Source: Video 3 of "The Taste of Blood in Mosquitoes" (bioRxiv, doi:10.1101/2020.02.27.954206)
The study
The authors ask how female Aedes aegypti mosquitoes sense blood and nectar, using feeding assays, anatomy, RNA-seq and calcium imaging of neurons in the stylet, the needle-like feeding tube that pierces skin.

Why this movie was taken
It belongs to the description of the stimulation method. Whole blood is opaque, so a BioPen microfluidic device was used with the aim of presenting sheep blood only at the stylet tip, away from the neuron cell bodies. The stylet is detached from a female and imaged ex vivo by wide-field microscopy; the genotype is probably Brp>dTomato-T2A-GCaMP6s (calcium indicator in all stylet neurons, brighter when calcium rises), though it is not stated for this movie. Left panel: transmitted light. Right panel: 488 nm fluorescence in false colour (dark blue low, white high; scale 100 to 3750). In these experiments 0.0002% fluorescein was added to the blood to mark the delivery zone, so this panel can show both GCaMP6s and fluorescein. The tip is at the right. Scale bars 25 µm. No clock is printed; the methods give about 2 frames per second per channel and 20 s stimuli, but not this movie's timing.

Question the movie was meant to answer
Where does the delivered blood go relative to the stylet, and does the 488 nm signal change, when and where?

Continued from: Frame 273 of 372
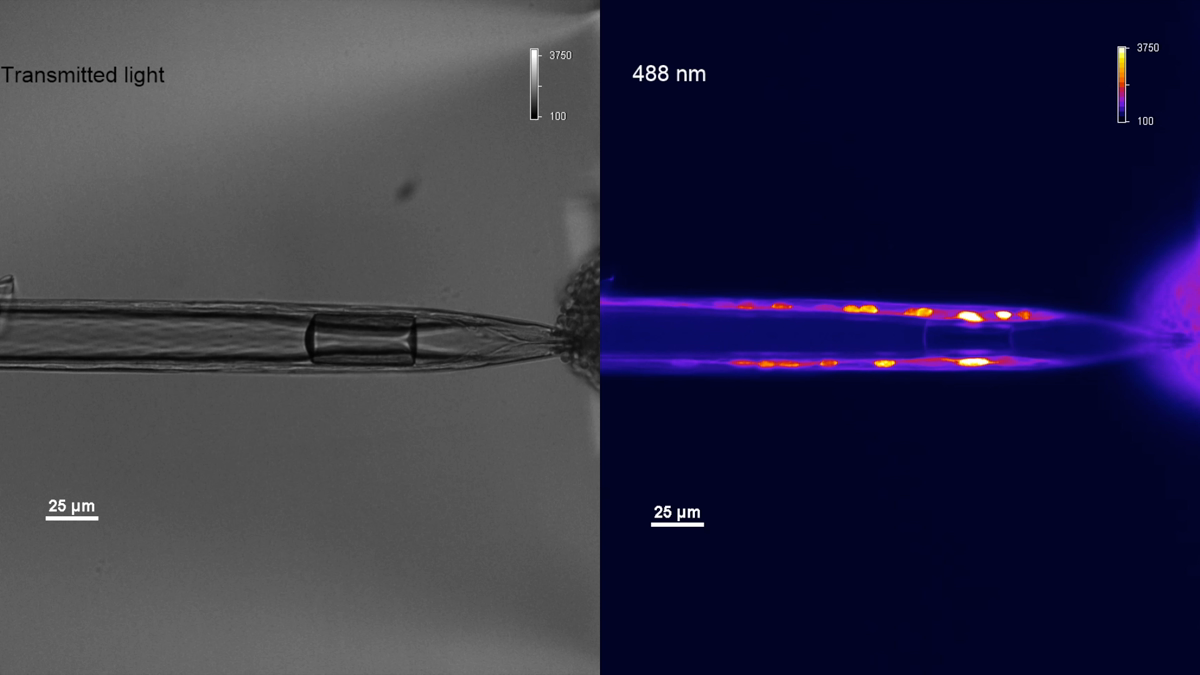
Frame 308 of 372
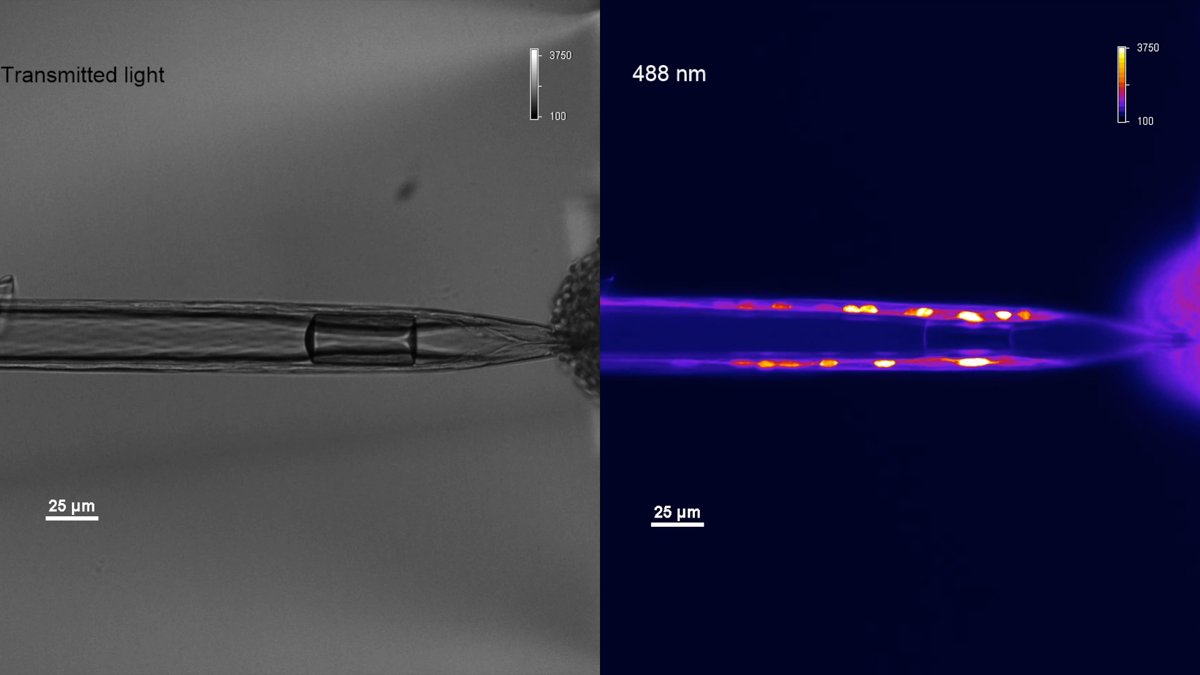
The stylet neurons keep their calcium raised, and several are still climbing, while blood stays at the tip. The paired somata farther up one wall, the soma between them and the saturated cell, the small soma nearest the tip in that wall, and several in the opposite wall brighten further over two successive fluorescence images, each step smaller than the last. The two large responders stay at the display ceiling, so much of any further change in them is hidden. Two somata more than 200 µm up one wall behave differently: they had risen early and are now flat. The dimmest cells far up the shaft change little. The response is therefore selective and differs in time course between cells.

GCaMP6s decays slowly, which could prolong a brief signal, but a further rise suggests continuing calcium entry, probably because ligands still reach the dendrites.

Red cells advance by about another layer, loosely packed along one flank, then settle back slightly there. The fluorescein halo brightens a little and its edge creeps a micrometre or two. Supply and suction probably still confine the blood, making direct contact with the somata an unlikely cause. The probable bubble remains still, so there is no sign of uptake.

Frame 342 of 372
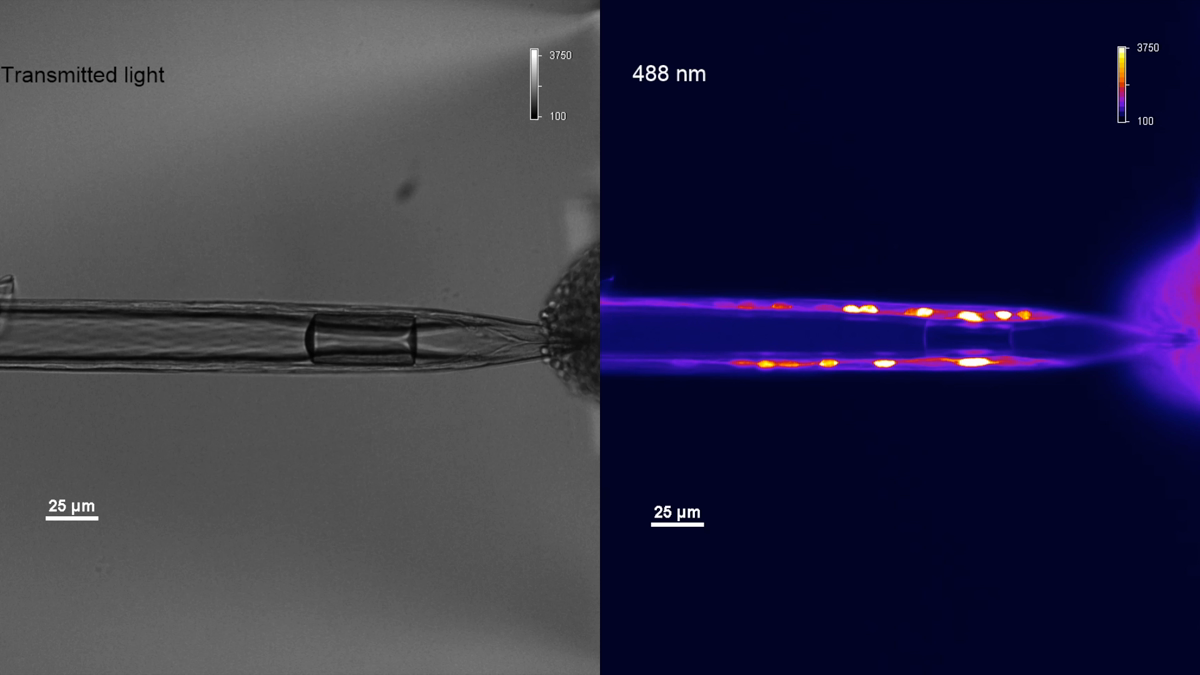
The stylet neurons are dividing into slow climbers and early responders that begin to sag, while blood bathes the tip. Most unsaturated somata in both walls, such as the pair farther up one wall, the small soma nearest the tip and several in the opposite wall, still brighten but by ever smaller steps, so calcium entry and removal are probably approaching balance under continued ligand exposure. Two somata more than 200 µm up one wall, which had risen early, fade slightly, which could be the start of adaptation in those cells. Saturation of the strongest responders could hide changes in either direction, and GCaMP6s's slow decay limits what these time courses say about firing.

Delivery, meanwhile, expands a little. Red cells add roughly one layer to the rear of the dome, and the fluorescein halo creeps about 4 µm back along the taper, so supply has probably gained slightly on suction. The halo still ends well short of the nearest soma. Cells rise and fall independently as it advances, further evidence that their signal is not dye glow. The probable bubble stays put, so uptake remains unlikely.

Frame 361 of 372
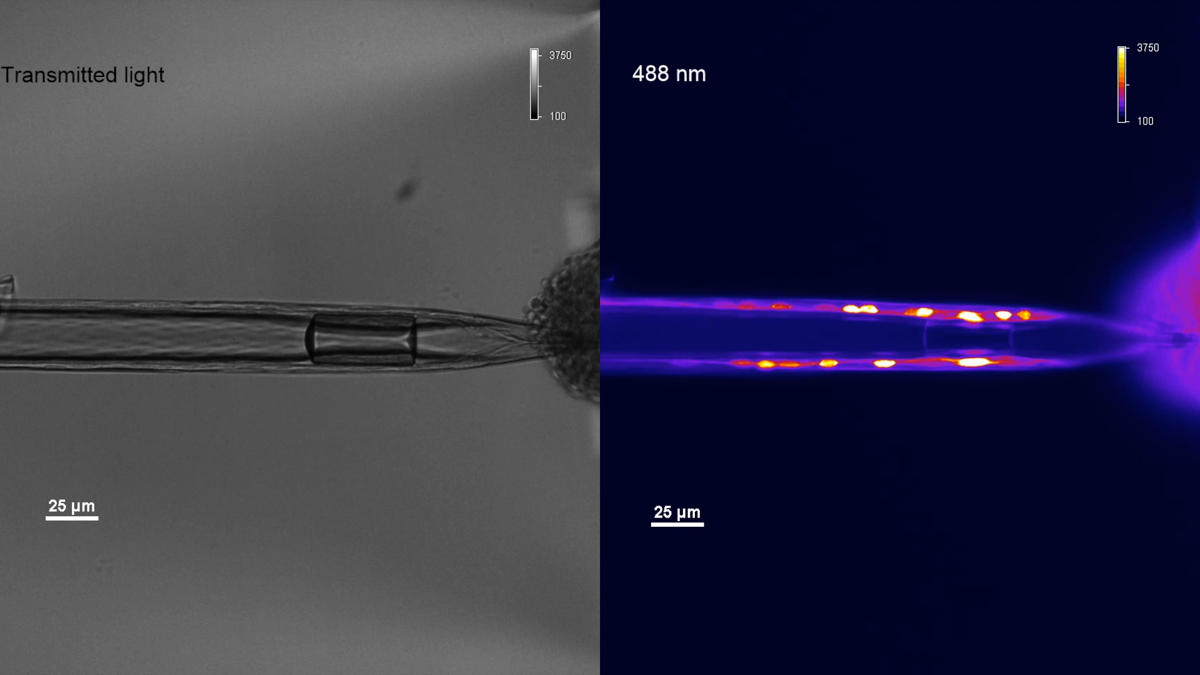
Most stylet neurons hold calcium close to its highest level while blood keeps bathing the tip. The small soma nearest the tip and several in both walls still creep up by a few per cent, whereas the two early responders more than 200 µm up one wall fade further and have now lost roughly 15-20% of their rise. The dimmest cells stay as they were. The changed dye pattern at the tip shows a new 488 nm exposure, so this is not a held image. Opposite trends in neighbouring cells under one light source make bleaching of the whole tissue an unlikely cause of the fading; weak adaptation of those neurons is more likely. Continued ligand exposure would explain the persistence in the rest, although slow indicator decay or impaired calcium clearance in a detached stylet could contribute.

Blood, meanwhile, creeps further back: red cells add one or two layers to the dome in successive steps, reaching farthest along one flank of the taper, about 35 µm behind the point. The fluorescein halo barely advances and now shows faint curved streaks, probably from uneven mixing or flow around packed cells. Delivery still ends well short of the nearest soma, and the probable bubble has not moved. Because blood has not been withdrawn here, this stretch does not test whether the calcium signal depends on its continued presence.

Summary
The female *Aedes aegypti* stylet combines a blood canal with sensory neurons whose somata lie in its walls. In other work, stylet neurons send dendrites to sensilla at the tip (PMC4549640). Through frame 211, about three to four seconds, the fluid stayed clear and the somata held stable, unequal brightness. Blood first touched the tip by frame 225, a fluorescein halo showed by 239, and a red-cell dome by 240 became denser by 255. Selected somata began to brighten at 256 and rose strongly at 273, probably because ligands at the dendrites depolarised the cells and calcium entered. Most unsaturated responders kept climbing by shrinking steps to 361, while two early responders far up one wall peaked at 273-291 and then lost about 15-20% of their rise. Red cells crept to about 35 µm behind the tip but never reached the somata. The title card gives real-time playback, and the channels refresh separately, the transmitted image every 15 frames and the 488 nm image every 17-18, about twice a second each. The response therefore begins within roughly a second of the first red cells and is strong just over a second after visible dye.

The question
Blood goes to the tip and stays there. Frames 255, 273 and 361 show red cells only around the distal taper; the nearest somata start about 70 µm behind the tip, and even the faint edge of the halo ends near 50 µm. The 488 nm signal changes in two places: fluorescein at the tip, from 239, and selected somata in both walls, from 256, clear at 273 and lasting to 361. Canal and fluid beside the somata do not change, so neither illumination nor dye glow explains the rise. This movie has no vehicle control or withdrawal, but a companion recording (Video 4) does: fluorescein-marked water gave an equally bright halo without a soma response, repeated blood pulses excited the somata, and their signal fell back to baseline between pulses. Flow alone is therefore unlikely. The ligand remains unidentified and the genotype unstated. Dendrite tracts brighten farther back than the bright dye, but at the extreme tip calcium and fluorescein still cannot be separated.

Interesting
1. *Neurons differ in response and time course.* Many somata climb through 361, two far ones sag after 273-291, and a few, such as the dimmest far up the shaft, barely change. The soma distal to the large opposite responder gains little, and neighbouring glow may account for that. This could reflect different receptors, dendritic access or adaptation. Confidence is good for selectivity and moderate for the sag, which is small but consistent over several exposures. Test: repeat blood pulses at lower gain, then apply salt, sugar, bicarbonate and ATP separately.

2. *Somata roughly 200 µm behind the tip brighten when only the tip meets blood, and are among the first to do so (256).* They may have very long dendrites, or be recruited by neighbours; onset in the same exposure as the cells nearer the tip shows no slow wave from cell to cell, but exposures half a second apart cannot exclude fast coupling. Confidence is good for the brightening, low for the cause. Test: trace single neurons, and cut or laser-sever dendrites before stimulation.

3. *Responses occur without visible uptake.* The probable bubble stays still and no red cells appear in the canal, so contact at the tip may suffice for detection without flow through the lumen. From 273, a weak glow between the walls reaches about 50 µm behind the tip, slightly ahead of the halo outside, so dye may enter the distal canal, or the glow may be calcium in dendrites. Confidence is moderate. Test: seal the canal, or compare tip contact with controlled suction using tracer-labelled blood and a flow-matched vehicle.

